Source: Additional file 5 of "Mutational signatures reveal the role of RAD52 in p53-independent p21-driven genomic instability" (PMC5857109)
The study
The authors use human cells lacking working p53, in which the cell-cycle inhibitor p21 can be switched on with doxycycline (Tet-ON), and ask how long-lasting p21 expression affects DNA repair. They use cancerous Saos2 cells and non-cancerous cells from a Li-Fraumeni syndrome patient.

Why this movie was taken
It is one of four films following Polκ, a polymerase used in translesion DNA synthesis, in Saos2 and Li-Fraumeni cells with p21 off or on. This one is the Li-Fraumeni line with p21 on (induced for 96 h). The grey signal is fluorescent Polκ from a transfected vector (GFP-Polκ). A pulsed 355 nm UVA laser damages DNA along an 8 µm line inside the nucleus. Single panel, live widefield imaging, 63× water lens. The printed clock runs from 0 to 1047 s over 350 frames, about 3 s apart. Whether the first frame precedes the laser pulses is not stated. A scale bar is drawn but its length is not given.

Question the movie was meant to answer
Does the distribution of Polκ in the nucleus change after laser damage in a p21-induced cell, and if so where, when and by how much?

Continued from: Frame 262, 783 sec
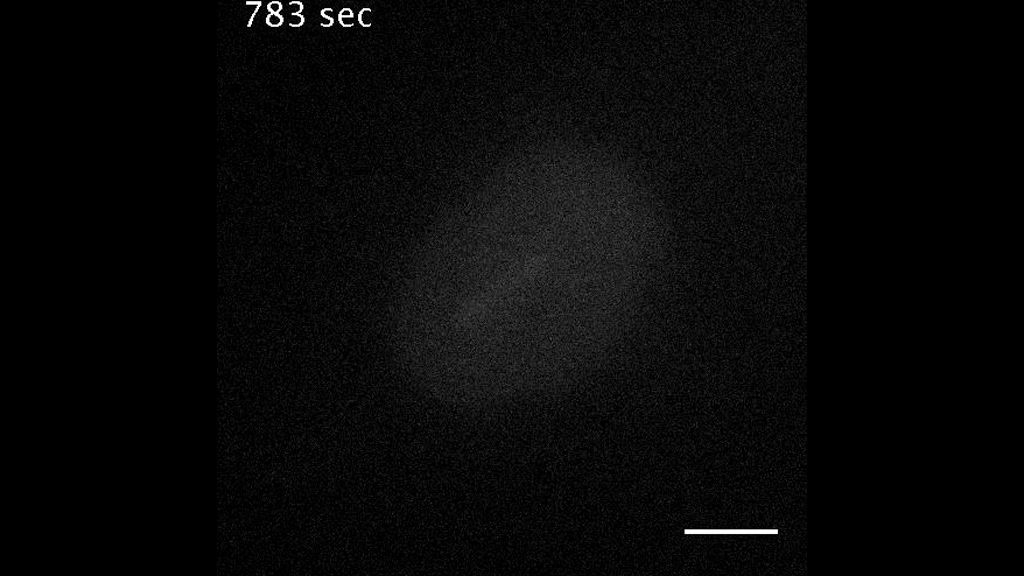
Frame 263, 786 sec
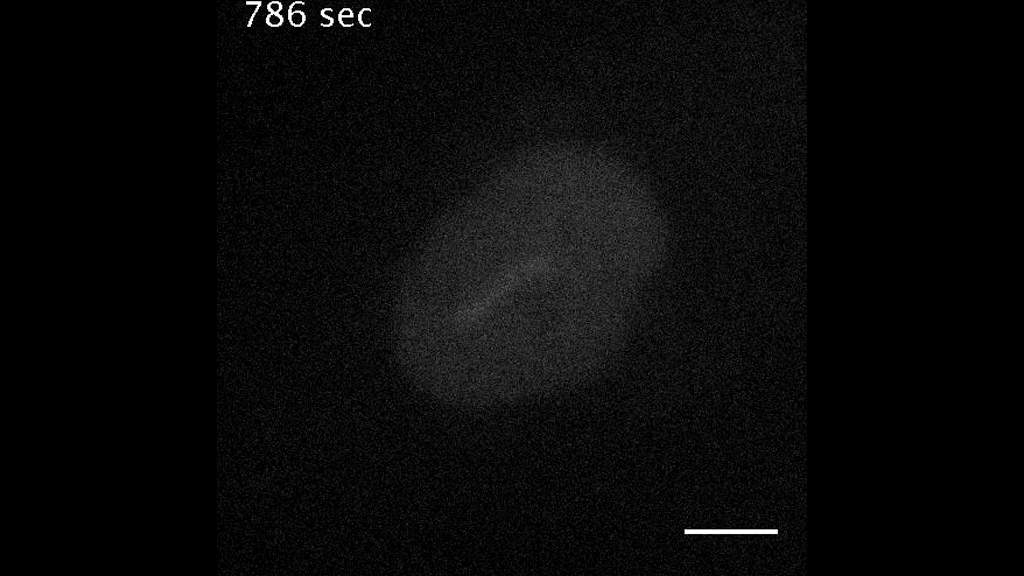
Polκ stayed bound along the damaged chromatin through the fading at 783 s, which was a slip of focus and not release. By 786 s the GFP-Polκ stripe is back on the same line with the same length, in the same frame in which the nuclear edge sharpens and the nucleus regains brightness. This is the outcome I said would settle it. Rebinding within 3 s is an unlikely alternative, because mobile Polκ can cross the line that fast but the stripe needed many minutes to reach this level.

The stripe is now continuous and still narrow, about 40% above its flanks, so nearly 13 minutes after the pulse some sites able to hold Polκ probably remain, confined to the struck chromatin. Its sharper contrast than at 783 s reports focus, not new recruitment, and the nuclear edge is also somewhat sharper than just before the slip. Most Polκ still fills the nucleoplasm.

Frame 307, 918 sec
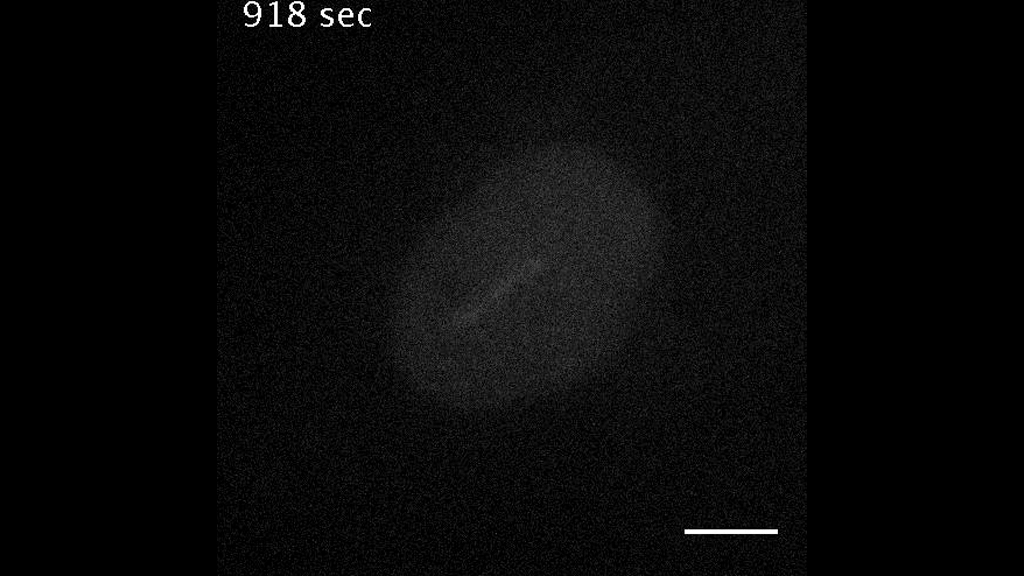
Polκ occupancy at the damaged chromatin has now levelled off, 15 minutes after the pulse, with no convincing net gain or release over this interval. The GFP-Polκ stripe stays about 40% above its flanks throughout. It looks broader at 897 s without losing contrast, and narrow again by 918 s. Stripe and nucleoplasm fade at the same rate, about 6% a minute, most simply from bleaching, although a slow loss of bound Polκ matched by new arrivals would look the same. Because the nuclear edge stays about equally sharp, this is the first stretch in which a plateau can be read without much help or hindrance from focus.

The stripe is slightly broader than in the sharp frames near 348 s although the edge is nearly as crisp. The two probably lie at slightly different depths, so edge sharpness is only a rough guide to small stripe changes. The end nearer the nuclear centre looks brighter at 831 and 873 s but less so at 918 s, which still does not establish uneven binding.

Some repair sites probably persist or are renewed, while most Polκ stays in the nucleoplasmic pool.

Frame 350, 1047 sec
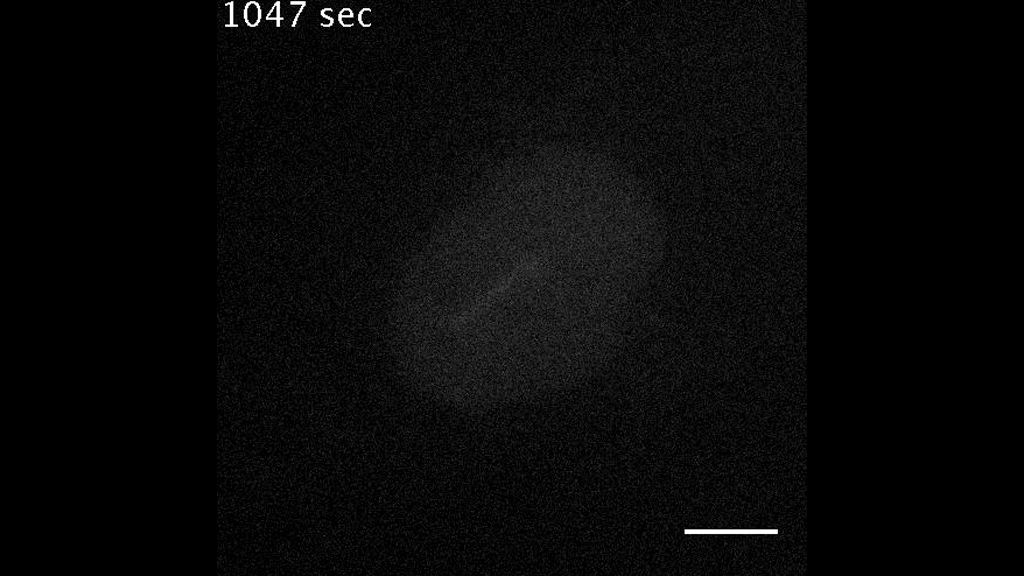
Polκ is still held along the damaged chromatin when the film ends, about 17 minutes after the pulse, so neither complete release nor spread beyond the struck line occurred. The GFP-Polκ stripe keeps its place and length through 1047 s. It is broader at 939 s, narrow again by 1005 s, and faint but traceable in the last frame. It stays about 40% above its flanks, and the nucleoplasm dims at the same rate, so bleaching probably explains most of the fading; the slightly weaker last frame is within the frame-to-frame scatter.

Across the film, a mobile nuclear pool mostly refilled the line within seconds, began binding within about 6–9 s of the pulse, then kept raising its share at the line for some 13 minutes before levelling off, with most Polκ never captured. Refocusing accounts for the abrupt steps, but comparisons at similar focus still show the rise. Persistent or renewed repair gaps, perhaps carrying PCNA, would explain this. If p21 is high in this cell, it permits slow, lasting recruitment; saying whether it reduces, delays or prolongs it needs p21-off cells compared in numbers.

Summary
Polκ acts here as a mobile nuclear pool that feeds a slowly growing bound fraction at damaged chromatin. Until about 15 s, GFP-Polκ fills the nucleoplasm almost evenly, partly excluded from probable nucleoli. A dark band at 18 s most likely marks GFP bleached by the laser, and mobile Polκ mostly refills it by 21 s. Binding is detectable along the line by 24 s and visible as a faint stripe from 33–45 s, about 7–8% above its flanks. The stripe then changes little between 216 and 348 s, rises clearly from 348 to 480 s, and stands about 40% above its flanks by 786 s, where it levels off to 1047 s. The abrupt steps at 216, 654–657 and 786 s came with sharper focus, and the losses at 213 and 783 s were defocus; yet at similar nuclear sharpness the stripe still rises, from about 11% at 200 s to 27% at 580 s and 32% at 765 s. Meanwhile the nucleoplasm fades, mostly from probable bleaching, so the stripe's growing share, not its brightness, reports net binding. Most Polκ was never captured. Lasting or renewed repair intermediates would explain the persistence, but none is labelled.

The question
Yes, the distribution of Polκ changes after damage in this cell. It is clear on where: Polκ gathers along one line beside the central dim patch, absent before the pulse and still present at 1047 s without lengthening. It is fairly clear on when: within about 6–9 s of the inferred pulse, then slowly upward for some 13 minutes, then level. It is approximate on how much: about 8% over the flanks in the first minute, 26% at 480 s and 40% at the end, with focus and out-of-focus light setting the uncertainty.

One cell without a p21 readout cannot show p21's effect. In the companion p21-off film of the same line, Polκ follows a different course: a stripe is visible 3 s after the bleached band appears, reaches about 36% over its flanks within one to two minutes, stays near that until about six minutes, and falls to about 13% by 13–15 minutes. The p21-on cell therefore recruits Polκ more slowly and, within these films, keeps it longer. That fits p21 competing for PCNA, since stabilized p21 blocks Polκ foci after UV in other cells (PMC3737556), but one cell per condition, differing focus and unknown GFP-Polκ levels leave it a suggestion.

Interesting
1. Polκ starts to bind within seconds but its share at the line keeps growing for about 13 minutes, far slower than diffusion. Gradual site formation, or p21 giving up PCNA slowly, could set the pace; fairly sure of the slow rise, unsure of the cause. Test by imaging PCNA and XRCC1 with Polκ, and by inducing a p21 mutant that cannot bind PCNA.

2. The stripe outlasts the seconds-scale movement of free Polκ and does not visibly spread, whereas the p21-off stripe declines. Polκ may exchange on persistent sites, or individual molecules may stay bound; repair may also finish more slowly with p21 on. I am sure of the persistence but not of the reason. Test by bleaching half the stripe at about 500 s and measuring recovery, in both conditions, and by blocking repair synthesis to see whether the stripe lasts longer.

3. Polκ shows no resolvable replication-type foci before damage, yet it is recruited afterward. The companion p21-on Saos2 film does show bright Polκ foci before the pulse, so such foci can be seen with this method, though this cell's blur could still hide small ones. The cell may be outside S phase, with Polκ serving gap-filling repair instead of stalled forks; low confidence. Test with a PCNA cell-cycle reporter or EdU labelling, alongside p21 staining of the same cell.

